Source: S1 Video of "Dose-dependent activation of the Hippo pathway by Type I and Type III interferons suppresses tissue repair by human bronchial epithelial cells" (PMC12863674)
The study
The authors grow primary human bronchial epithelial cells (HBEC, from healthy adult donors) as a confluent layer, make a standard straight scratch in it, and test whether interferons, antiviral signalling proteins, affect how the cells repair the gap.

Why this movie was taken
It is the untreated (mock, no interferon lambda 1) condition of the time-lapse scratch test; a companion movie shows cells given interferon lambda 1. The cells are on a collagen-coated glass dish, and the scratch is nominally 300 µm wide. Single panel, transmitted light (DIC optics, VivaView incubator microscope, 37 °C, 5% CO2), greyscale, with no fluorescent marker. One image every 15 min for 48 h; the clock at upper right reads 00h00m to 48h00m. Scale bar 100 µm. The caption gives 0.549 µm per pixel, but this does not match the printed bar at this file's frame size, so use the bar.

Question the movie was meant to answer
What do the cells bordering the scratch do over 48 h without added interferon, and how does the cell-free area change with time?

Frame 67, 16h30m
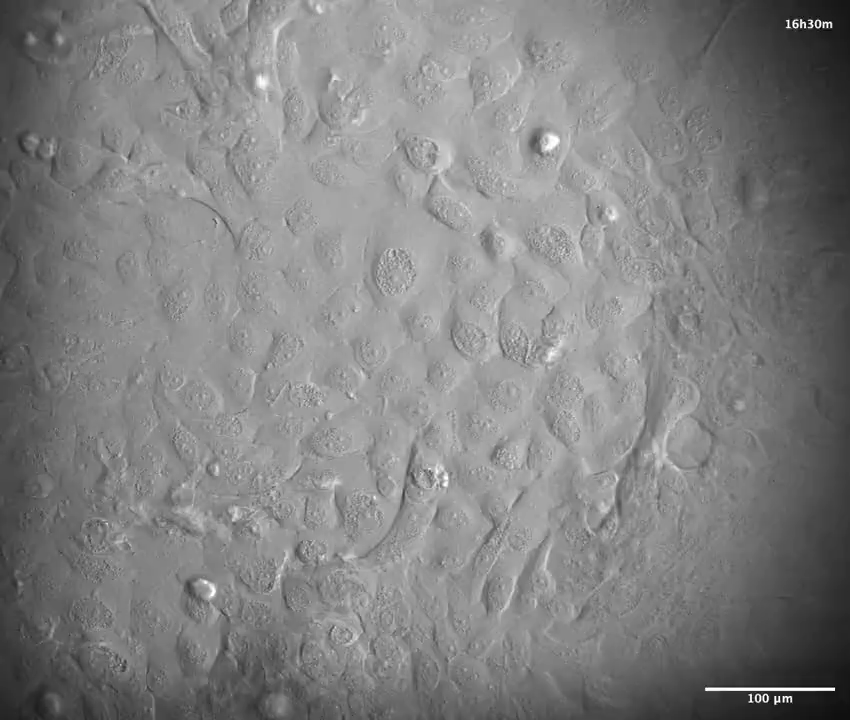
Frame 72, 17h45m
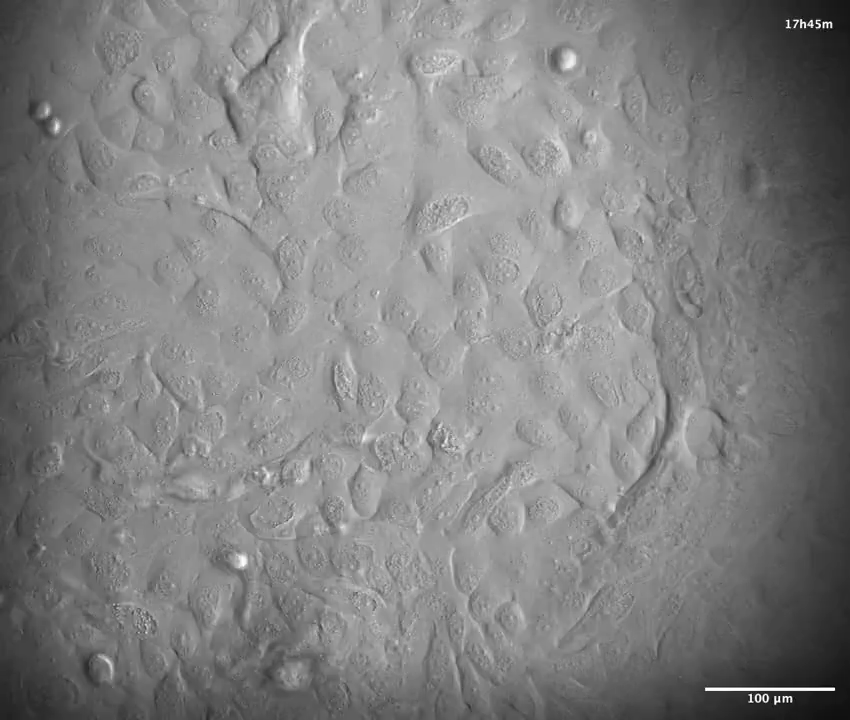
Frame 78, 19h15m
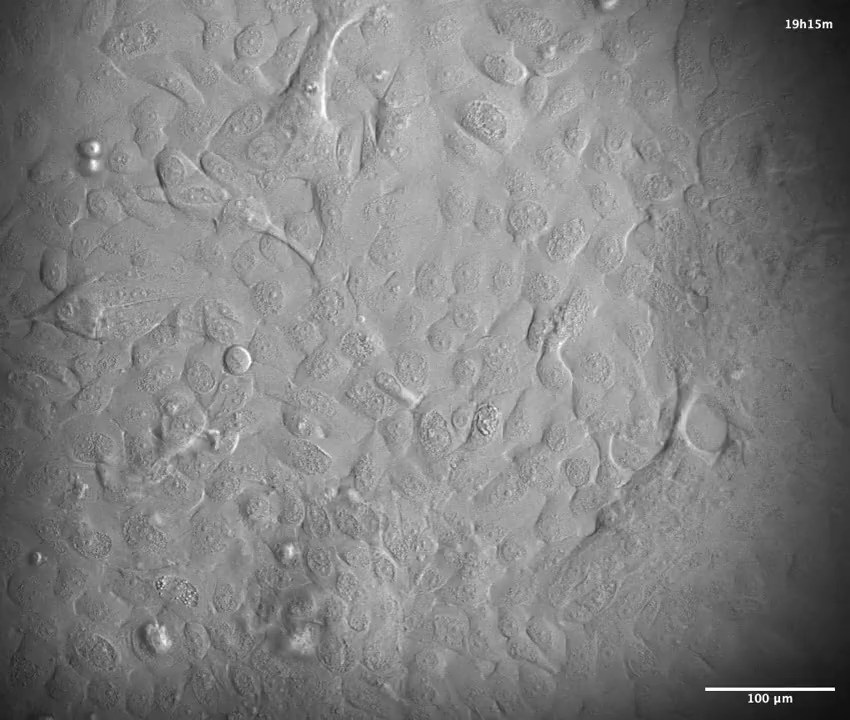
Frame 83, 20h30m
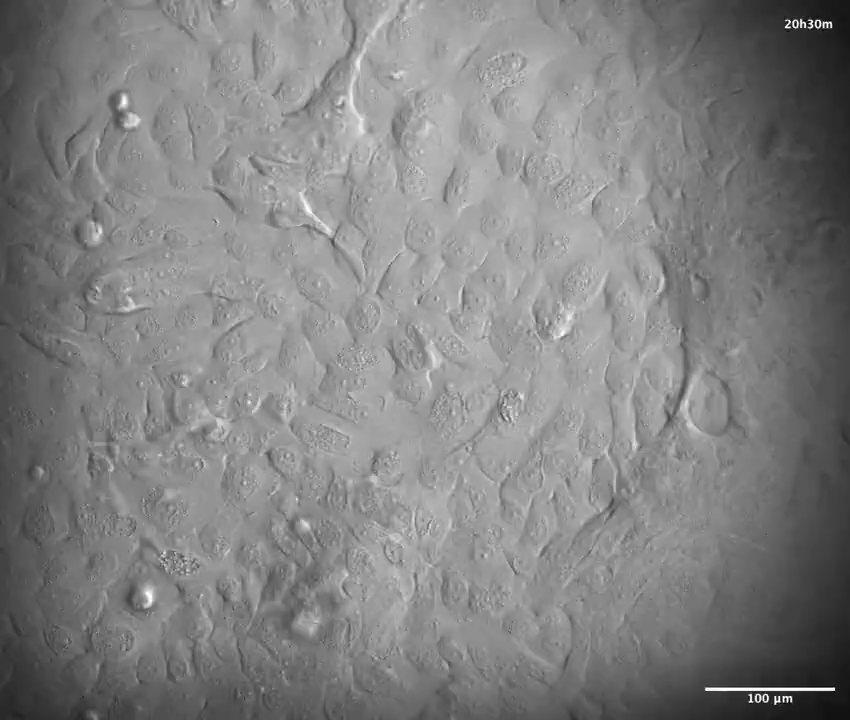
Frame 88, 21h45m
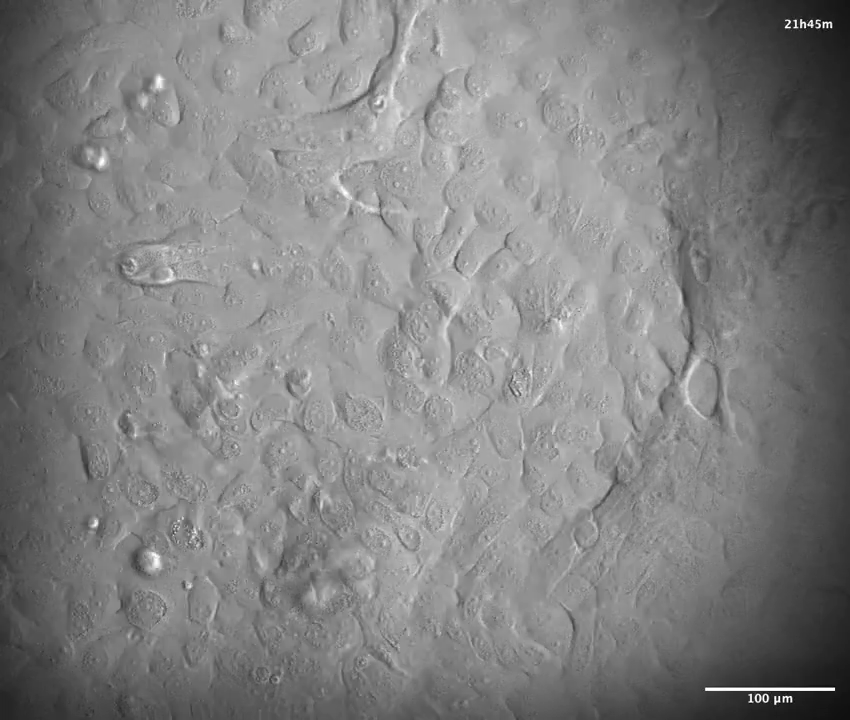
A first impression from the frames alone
A mechanical boundary between moving and nearly static cells forms near the original right-hand wound margin. Seen: from about 16h a bowed band separates moving cells from a slow, finely textured region. It sharpens, branches, straightens and still exists at 48h. It lies in roughly the zone where the right sheet began at 0h. Known: boundaries between motile and jammed epithelial regions can concentrate tension. Inference: cells that entered the wound may have stayed mobile while the older sheet behind the right margin stayed jammed, so the healed layer keeps a mechanical memory of where the wound edge was. It could instead be a fold or overlap.

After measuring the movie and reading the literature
A moving strand, not a wound-edge memory
In the one scratch seen to close, a strand appeared between fast and slow airway cells, was carried along with them by about 0.15-0.2 mm, and stayed visible after all movement stopped, so it does not mark where the wound edge had been.

Limits first. This is one band in one closed wound. No replicate, actin or myosin label, section, laser cut or unscratched layer exists here, so what made the strand and whether it is under tension are untested. The only other movie never closes.

What is seen is this. After closure, cells stream up the former gap while the right flank is slower. Glass marks show no drift in 3 of 3 later blocks. At 16 h speeds are 37-39 µm/h on the wound side and 4-7 on the right. The contrast is present at 14 h, 55-70 px left of the incipient band, is about twofold at 19-25 h, and is absent at the band by 28 h. By 40 h all cells are nearly still, yet the line remains at 48 h. It is thus a boundary between moving and slower cells for roughly ten hours, not to the end.

The test of whether the band is a special place mostly fails. Shifted copies of its outline meet equal or greater shear in 14-92% of placements in five of six frames; only frame 90 stands out, 0 of 108. Convergence stands out in one of six. Ridges also form mid-wound, and the interferon movie has a bowed strand beside debris without closure. Debris at the band's lower tip when it forms is a live alternative. I therefore hold shear as the cause at about 50%.

The margin-memory reading does not hold. The right sheet moved left at 9-13 µm/h for the first 12 h. All 38 sampled band points at frames 78 and 90 lie on the wound side of the 0 h margin. Back-tracked points from both flanks end behind that margin, 24 of 26 and 26 of 26, though only 22 and 11 remain in frame throughout. So the line does not divide cells that entered the wound from an old immobile sheet.

The firmest result is that the line travels with the cells. Twenty-seven points on it, moved by measured flow, stay a median 3.8-5.3 px from the band in five later frames; unmoved they would be 16.5-40 px away. Nine of 27, all uppermost, miss it by frames 130 and 160. A branch point tracked directly rises about 155-160 µm. The lower late segment is made of other material and formed later.

The paper plots area and distance travelled, and none of the scratch figures I viewed shows this. The nearest paper opened, PMC9276766, describes moving seams between two colliding tissues. What is left as new is one strand within apparently one sheet that outlasts the flow.

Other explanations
1. Scratch debris nucleates the strand (about 30%; can act together with shear). For, by eye: a damaged-cell clump near (700,440) at frame 1 lies near (600,510), at the band's lower tip, at frames 51-63, next to a ring-like strand seen from frame 36; S2 has a bowed strand by debris in an unclosed sheet, which speaks against closure or streaming being necessary. Against: no clump on the upper strand. 1 of 1 place, no statistics.
2. Memory of the original margin, right sheet jammed throughout (about 5%). For: roughly the same zone; right side is slower at 14-25 h. Against: early advance of that sheet, 38 of 38 sampled band points offset to the wound side at frames 78 and 90, motion with the tissue, and both flanks derive from behind the margin.
3. Seam between left and right sheets (about 5%). Against: 24 of 26 wound-side back-tracks end behind the right margin; errors build up over 77 frames.
4. Ordinary fold or ridge of a crowded layer with no special link to wound or shear (about 10%). For: a thick ridge and strands also form mid-wound, and the shear is not exceptional in 5 of 6 frames. No unscratched layer to test it.
5. Artefact (about 2%). Against: zero drift; the right side gave 3-4 px/frame earlier. For a partial bias: identical-pixel fraction is 0.17-0.24 at the dark right edge against 0.05-0.08, so the rightmost speeds may read low.

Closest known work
Nearest opened: PMC9276766. Colliding MDCK sheets keep an unmixed boundary that moves with density gradients; the fused tissue later expands "without memory of the collision". Same: a visible tissue line that moves after sheets meet, and no lasting memory. Differs: a labelled seam between two tissues; here both flanks appear to come from one sheet. It cites deformation waves at boundaries after collision; that paper was not returned by a check and not read.
PMC12866692 (opened): jammed and flocking states, including primary bronchial ALI explants after EGF or amphiregulin. Same: coordinated bronchial flow. Differs: no scratch.
PMC3167843 (opened): scratch against enzymatic denudation and the role of damage. Differs: no post-closure strand in passages read.
PMC13213797, PMC7026004 and PMC9371707: abstracts only; airway jamming and unjamming, keratinocyte sheet displacement.
Left as new: one instance of a strand beside a post-closure stream, carried about 155-200 µm and kept after arrest. My searches cover titles and abstracts only.

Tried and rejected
Apparent stage drift (327 px vertical, 174 px horizontal) rejected by glass marks. First PIV unfinished; second saturated at 12 px/frame; band profiles use the 22 px rerun. Rejected: velocity step to 48 h; exclusivity of ridges to the right margin; exceptional shear at most frames and exceptional convergence; a fixed line. Changed since the first version: the left flank was described as partly from behind the margin; counting gives 24 of 26, so the line does not separate new wound cells from an old sheet. Band and margin were hand-traced without blinding; PIV windows are about 46 px.

